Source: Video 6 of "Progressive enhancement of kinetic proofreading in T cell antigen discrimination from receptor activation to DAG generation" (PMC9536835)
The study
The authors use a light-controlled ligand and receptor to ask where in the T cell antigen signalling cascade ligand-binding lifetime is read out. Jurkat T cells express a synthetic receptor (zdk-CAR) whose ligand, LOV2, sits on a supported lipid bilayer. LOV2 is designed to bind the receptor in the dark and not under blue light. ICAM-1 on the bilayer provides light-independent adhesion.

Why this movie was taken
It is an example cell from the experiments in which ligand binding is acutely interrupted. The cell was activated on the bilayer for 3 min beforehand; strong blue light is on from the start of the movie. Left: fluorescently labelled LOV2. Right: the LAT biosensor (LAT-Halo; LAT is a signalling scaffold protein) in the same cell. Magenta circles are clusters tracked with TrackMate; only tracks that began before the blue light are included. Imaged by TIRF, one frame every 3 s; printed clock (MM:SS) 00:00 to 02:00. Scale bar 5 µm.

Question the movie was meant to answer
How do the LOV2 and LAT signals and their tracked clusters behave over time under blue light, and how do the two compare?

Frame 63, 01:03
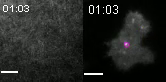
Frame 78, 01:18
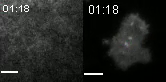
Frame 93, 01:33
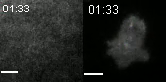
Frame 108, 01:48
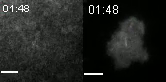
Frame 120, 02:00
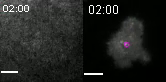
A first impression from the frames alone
Late LAT events recur at one fixed central site, possibly a trafficking hub. Seen: the central spot stays within roughly half a micrometre of its starting position for two minutes while the cell edges move several micrometres. A new punctum (clear at 01:09), shape changes at 01:39 to 01:42, a streak about 2 µm long (01:48) and a neighbouring spot (01:51 to 02:00) all appear beside it, with no LOV2 cluster there. Established: LAT also resides on vesicles, and T cells can bring the centrosome and recycling compartment to the contact. Inference: the site may be a centrosome-associated LAT compartment, making the last 'surviving cluster' partly a membrane carrier rather than a scaffold. The notes consider vesicles one at a time, not a shared hub.

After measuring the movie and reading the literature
Late LAT spots show no clear hub
In one T cell, a spot of the signalling protein LAT stayed in one place for two minutes after its ligand was switched off, but only 2 of 10 later lasting spots arose beside it, no more than chance could give, so a trafficking hub is neither shown nor fully excluded.

What would decide this cannot be run here: no centrosome, vesicle, Grb2 or phospho-LAT marker was imaged. The one test the movie allows, whether late LAT spots gather at the persistent site, came out without support.

When ligand binding is cut by light, LAT clusters should fall apart. In this one cell a spot near the middle outlasts nearly all others. The raw events are real. Over 41 time points the spot keeps its position to about 0.14 µm SD while the footprint shrinks from 221 to 90 µm². Neighbours appear 1.9, 2.0 and 1.3 µm away at 69, 105 and 114 s, and at 108 s the spot is a streak of about 2.8 µm, once in 37 time points.

The pattern is what fails. Late spots also arise elsewhere, notably 5-7 µm away in the upper lobe. Only 2 of 10 lasting births fall within 2 µm, where 15.5% of the area lies (p 0.47); the generous count is 4 of 16 (p 0.23). In 24 alternative settings p runs from 0.12 to 0.86. This is not proof of chance: power is only 62-85% even if half of births belonged to a hub. Video 3 gives 29 of 356 against 23.0 expected (p 0.11), with 3 of 22 cell-epochs nominally enriched, none after correction. That is a weak lean, and it counts against my reading.

Immobility is not special: seven other LAT tracks are comparably fixed, though shorter. The central spot was already a cluster at time zero. Immobile membrane LAT assemblies are known (PMC12071625), so a persistent or re-forming cluster is the ordinary inference. Its contrast dips at 15 s and recovers, and its circle vanishes at 12-24 s, so it is not demonstrably one unbroken cluster. A faint LOV2 haze is high at the site and at two of three neighbours, but not at the 69 s punctum; it may be residual ligand or background.

Vesicles remain possible. Tubular VAMP7 vesicles dwelling at clusters are published (PMC5964120), but one streak identifies nothing. The paper's searched text has no hub; its figures show this cell to 30 s and residual central LAT at 2 min in a LAT cell.

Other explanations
(a) Individual LAT/VAMP7 vesicles or tubules visiting a membrane cluster without a shared hub, about 20%. For: one elongated profile at 108 s; published tubular vesicles, dwelling at clusters and LAT flares (PMC5964120). Against: 1 streak in 37 time points, no directed movement resolvable at 3 s, no marker.
(b) Centrosome-associated LAT compartment shared by the late events, about 8%. For: central, fixed; weak lean in some settings (3 of 5, p 0.12) and in Video 3 (p 0.11). Against: 2 of 10 births (p 0.47), no setting below 0.1, similar immobility elsewhere. Underpowered, so not excluded.
(c) Membrane folding or closer contact during contraction, about 8%. For: 2.5-fold contraction; folds visible in Video 3. Against: compact spot present before contraction.
(d) Display artefacts alone, about 4%. Circles inflate brightness and frames repeat, but the puncta exist in circle-free frames.

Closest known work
Nearest: PMC5964120 (opened). Same: Jurkat LAT/VAMP7 vesicles, MTOC-associated pool at the contact, tubular shapes, dwelling at clusters, LAT flares. Differs: markers used, stimulation continues. What is left as new: only the possibility that such traffic persists at one spot after ligand release, which this movie does not establish.
PMC12071625 (opened): immobile long-lived membrane LAT assemblies versus transient central vesicles; continued stimulation.
PMC7916135 (opened by keyword): LAT with VAMP7/GMAP210 at activation sites by TIRF; no ligand withdrawal in the passages read.
PMC6599081 (title and abstract only): GMAP210 delivery of LAT.
PMC5510181 (title and abstract only): LFA-1 cross-linking can lead to LAT phosphorylation at one tyrosine; relevant because ICAM-1 stays.

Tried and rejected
Enrichment of late births at the site: 2 of 10, p 0.47; 24 alternative settings, p 0.12-0.86. Special immobility: 7 other tracks comparable, though shorter. Video 3 repeat: p 0.11, 3 of 22 epochs nominally enriched; its detections include membrane texture and the longest track is a loose stand-in for the site. Streak as noise: rejected as shape outlier, but one time point. Complete absence of LOV2: not supported. Panel misregistration: shift near 0 px, though scale bars differ, 17 vs 19 px. Circled-frame brightness not used.
Against my own reading: the site re-brightens, the weak lean in Video 3 and with edge spots removed, and the modest power.

